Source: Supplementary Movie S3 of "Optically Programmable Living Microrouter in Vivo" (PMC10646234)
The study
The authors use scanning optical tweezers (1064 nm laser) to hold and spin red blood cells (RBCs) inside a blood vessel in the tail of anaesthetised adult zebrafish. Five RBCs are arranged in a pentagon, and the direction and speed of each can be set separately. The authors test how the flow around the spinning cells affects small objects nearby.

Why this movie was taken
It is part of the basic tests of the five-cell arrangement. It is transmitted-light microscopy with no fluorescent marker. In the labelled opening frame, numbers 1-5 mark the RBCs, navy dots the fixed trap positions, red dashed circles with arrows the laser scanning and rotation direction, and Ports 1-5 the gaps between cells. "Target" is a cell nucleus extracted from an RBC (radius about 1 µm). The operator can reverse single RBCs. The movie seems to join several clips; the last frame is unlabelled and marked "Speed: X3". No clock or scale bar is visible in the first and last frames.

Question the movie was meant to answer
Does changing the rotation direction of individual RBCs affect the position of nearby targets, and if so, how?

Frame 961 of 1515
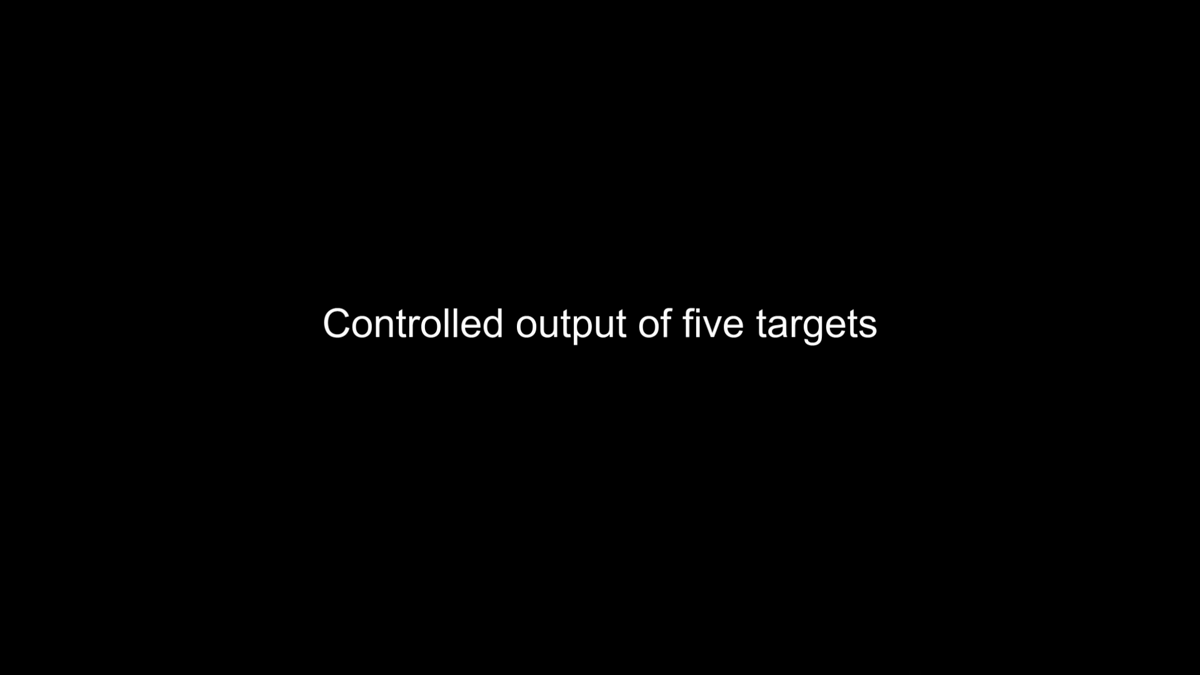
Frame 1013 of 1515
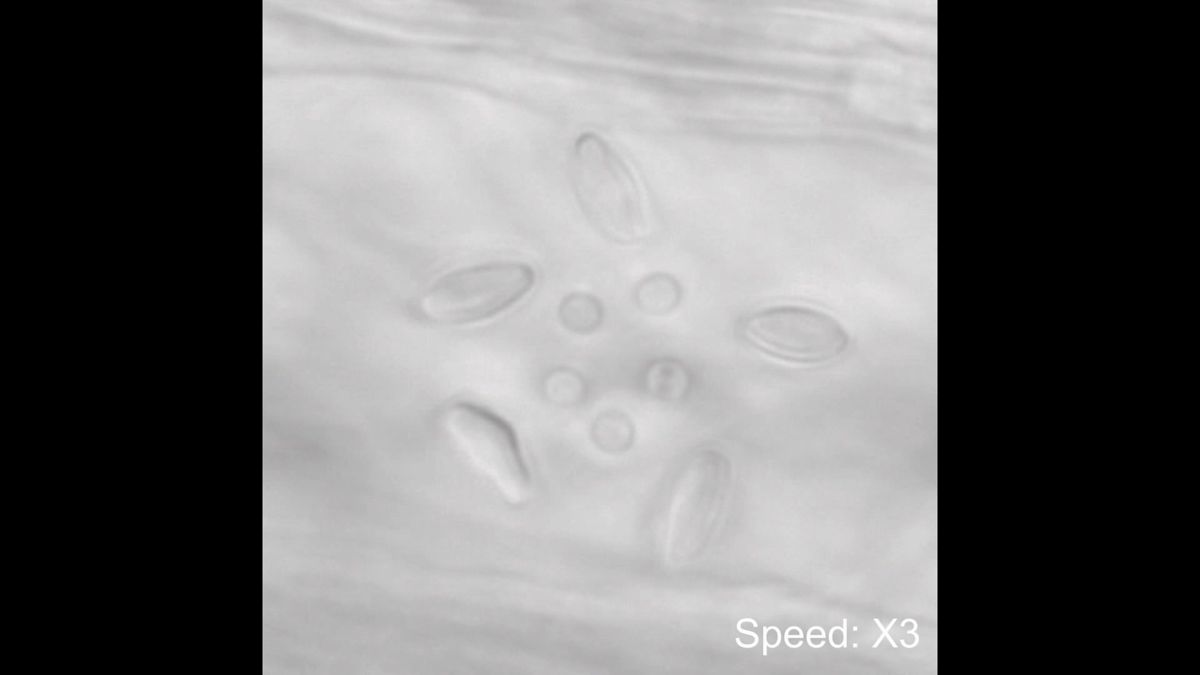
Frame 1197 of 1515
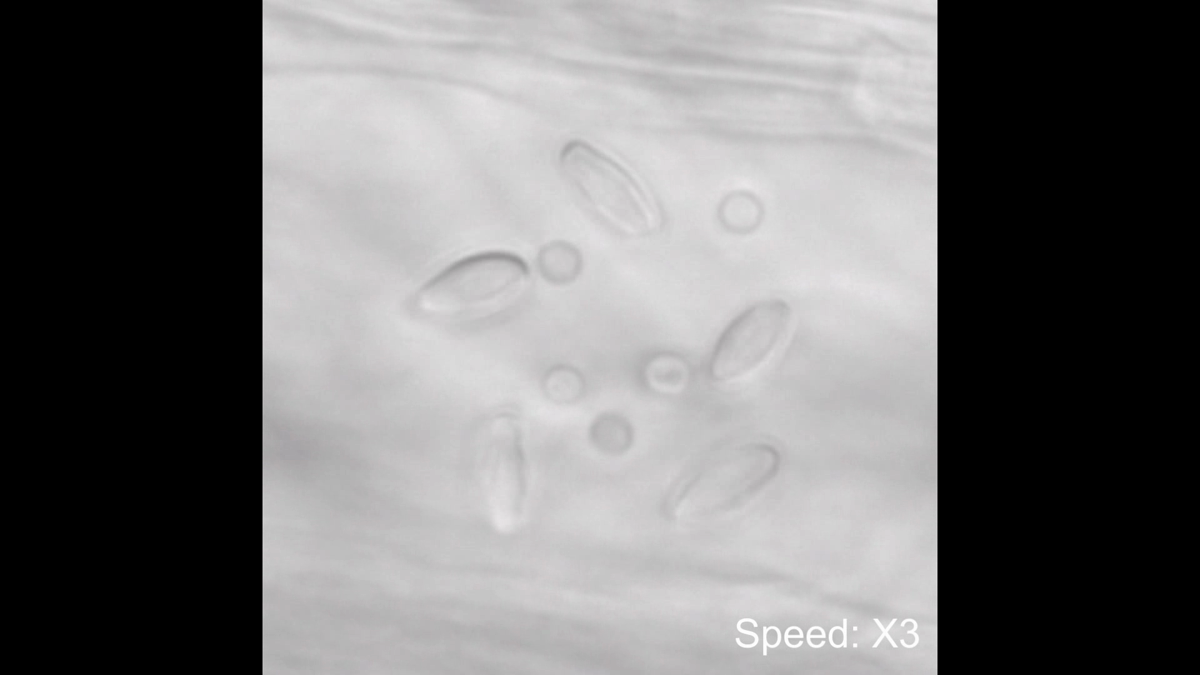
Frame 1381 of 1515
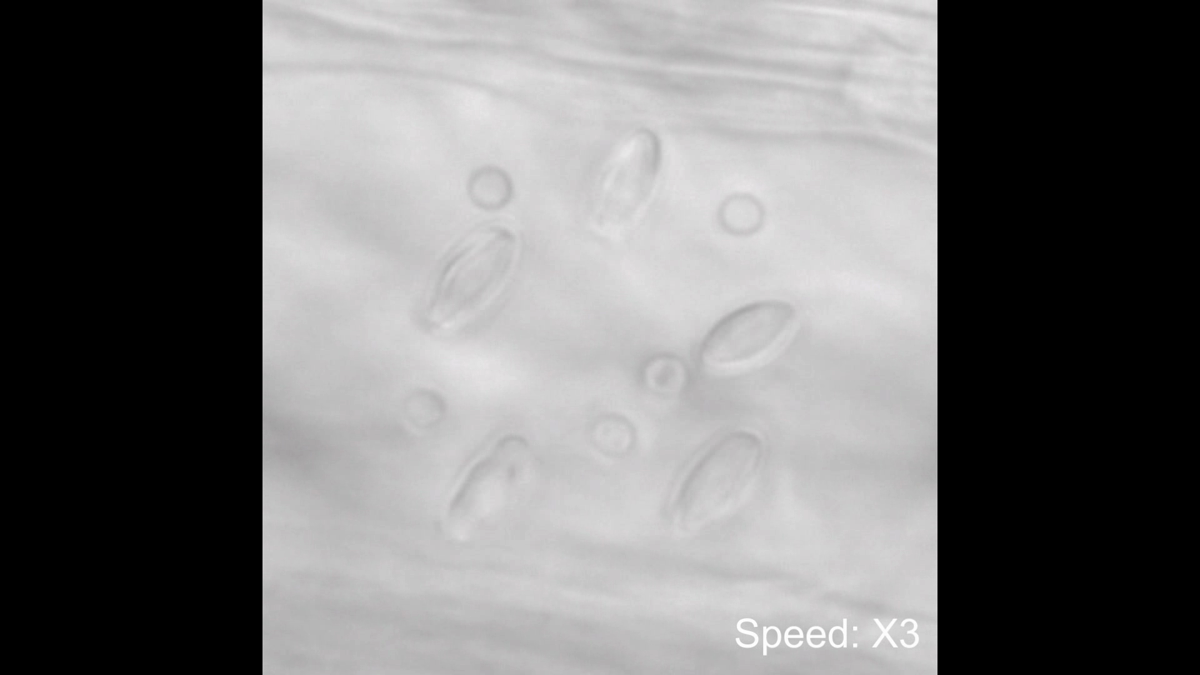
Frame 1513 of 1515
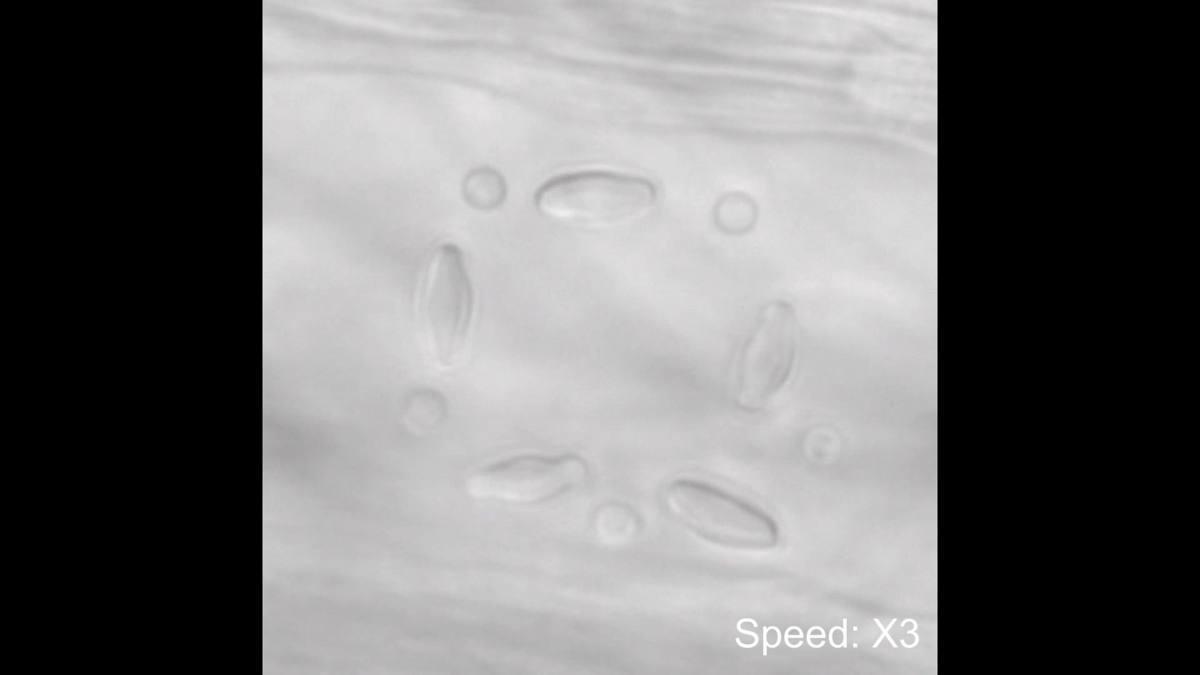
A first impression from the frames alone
The same reversal at the same gap moves a target in one trial but not in the other. Seen: in the input trial cell 5 turns anticlockwise near 925, and about two turns later the target outside Port 5 moves in. In the output trial cell 5 again turns anticlockwise near 1459, but the target parked outside Port 5 barely moves through 1513, while the spotted target leaves through Port 4. Established: at low Reynolds number the stream should follow the reversal almost at once. Inference: reversal alone does not decide transport. One reversed cell should make an inlet on one side and an outlet on the other, and trap hold or release may choose which target moves. The notes do not make this matched comparison.

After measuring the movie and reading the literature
Parked target feels the flow but stays put
When the spinning pattern of the red cells is switched, the particle parked at the same gap is tugged slightly inward in both trials (2 of 2), but it travels only in one, so something, probably a laser trap, seems to be holding it in the other.

First, what counts against the finding. The movie does not cleanly show cell 5 reversing in the output trial: one orientation measure changes there, a second does not (p = 0.64). Cell 4 changes at the same moment in both trials (p = 0.0035 and 0.019), so the switch is not one cell alone. The last panel of Figure S5 marks cell 2 as reversed. No trap record exists, so the proposed cause cannot be tested here.

What is seen is firm for two clips. After the switch near frame 925 the target outside Port 5 waits, jumps at 949 and is inside by 958. After the switch near 1459 a similar target is still there at the last frame, while the spotted target leaves through Port 4 at about 1498. The wall is steady.

The useful test is whether the stream reaches the parked target in the second trial. It appears to. With a fixed template the Port 5 target shifts inward in 2 of 2 switches, by (-2.8,+1.4) and (-2.8,+1.1) px, about 0.2 um. Change points are 925 and 1462, and earlier window differences never exceeded 1.1 px. The Port 4 and Port 3 targets also shift in both trials, and those at Ports 1 and 2 do not. This pattern is what a handover from cell 4 to cell 5 should give under the paper's port rule (inference made after the measurement).

So a weak, distant or absent stream is a poor explanation, and a restraint is likely. A laser trap is the best guess: travelling targets wait and leave suddenly, and focus changes as they go free or stop, while the parked one shows no such change. A flexible wall attachment, or beam crosstalk as the source of the small shift, remains possible.

The paper gives the port rule and says that targets were trapped in two other tests, yet its Discussion says only the five cells were irradiated. Figures S4 and S5 plot waiting targets as vertical lines without comment; the exported target's later stay is not plotted. Holding one object while another moves, and holding cells by laser against flow, are known.

This is ordinary hold-and-release physics, and a caution about reading these two clips as proof that rotor direction alone selects a target. A trap log, or a repeat with the parked target released, would settle it.

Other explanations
1. RBC5 did not reverse in the output trial (about 8%). For: second orientation measure, p = 0.64; Fig S5c. Against: first measure; Port 4 export and the Port 5 inward shift both fit RBC5 reversed.
2. Stuck or tethered to the vessel wall (about 12%). Against: it was carried there freely and stopped at about 1120 with a focus change. A flexible tether would also give a small tug.
3. Too far or too deep for the stream (about 5%). It may sit somewhat farther out; port geometry was not measured reliably. Against: equal shift in both trials; the paper simulates import starting 8 um before the velocity maximum.
4. The shift is crosstalk from reprogramming a time-shared beam, not flow (about 10%). Not excluded. Directions match flow, Ports 1 and 2 do not shift.
5. Clip ends too soon for a free target (about 3%): 54 frames seen, against a 24-frame wait and a 9-12 frame transit in the input trial.
6. The difference belongs to RBC4's simultaneous change (about 5%): it occurs in both trials, so it cannot by itself explain why only one target travels.
Rivals overlap; the figures do not sum to one.

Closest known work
Nearest: PMC10646234 (source, opened). Same: one rotor serves an inlet and an outlet; target trapping mentioned. Left as new: the matched comparison and the 0.2-0.3 um shift of a parked target in 2 of 2 switches.
PMC6418258 (opened at passages): five trap-driven rotors in a ring, one target held while another moves. Differs: holding is by a flow stagnation point under feedback, in vitro.
PMC7375249 (opened at passages): optically held RBCs in zebrafish stay put against blood flow and leave when the laser is removed; optical force balanced against drag. Same hold-and-release principle; no parked nuclei or pentagon of rotors as router.
Search for trapped beads as flow sensors gave no match in the openings. That drag displaces a trapped bead is established knowledge.

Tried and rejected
Restarted updating-template tracking gave false 2-8 px offsets, replaced by fixed templates. Several early updating tracks were lost (scores about 0.35-0.6) and not used, so the other eight transfers were not measured. Reading turning sense from step size failed: RBC2 gives 57 deg in the input trial and about 120 in the output trial with no switch in either window. My earlier statements that only RBC5 switched, that shifts occur only at Ports 4 and 5, and that the paper mentions a trapped target once are withdrawn. Conversion to seconds was given up: no clock. RBC-centre distances were unstable.

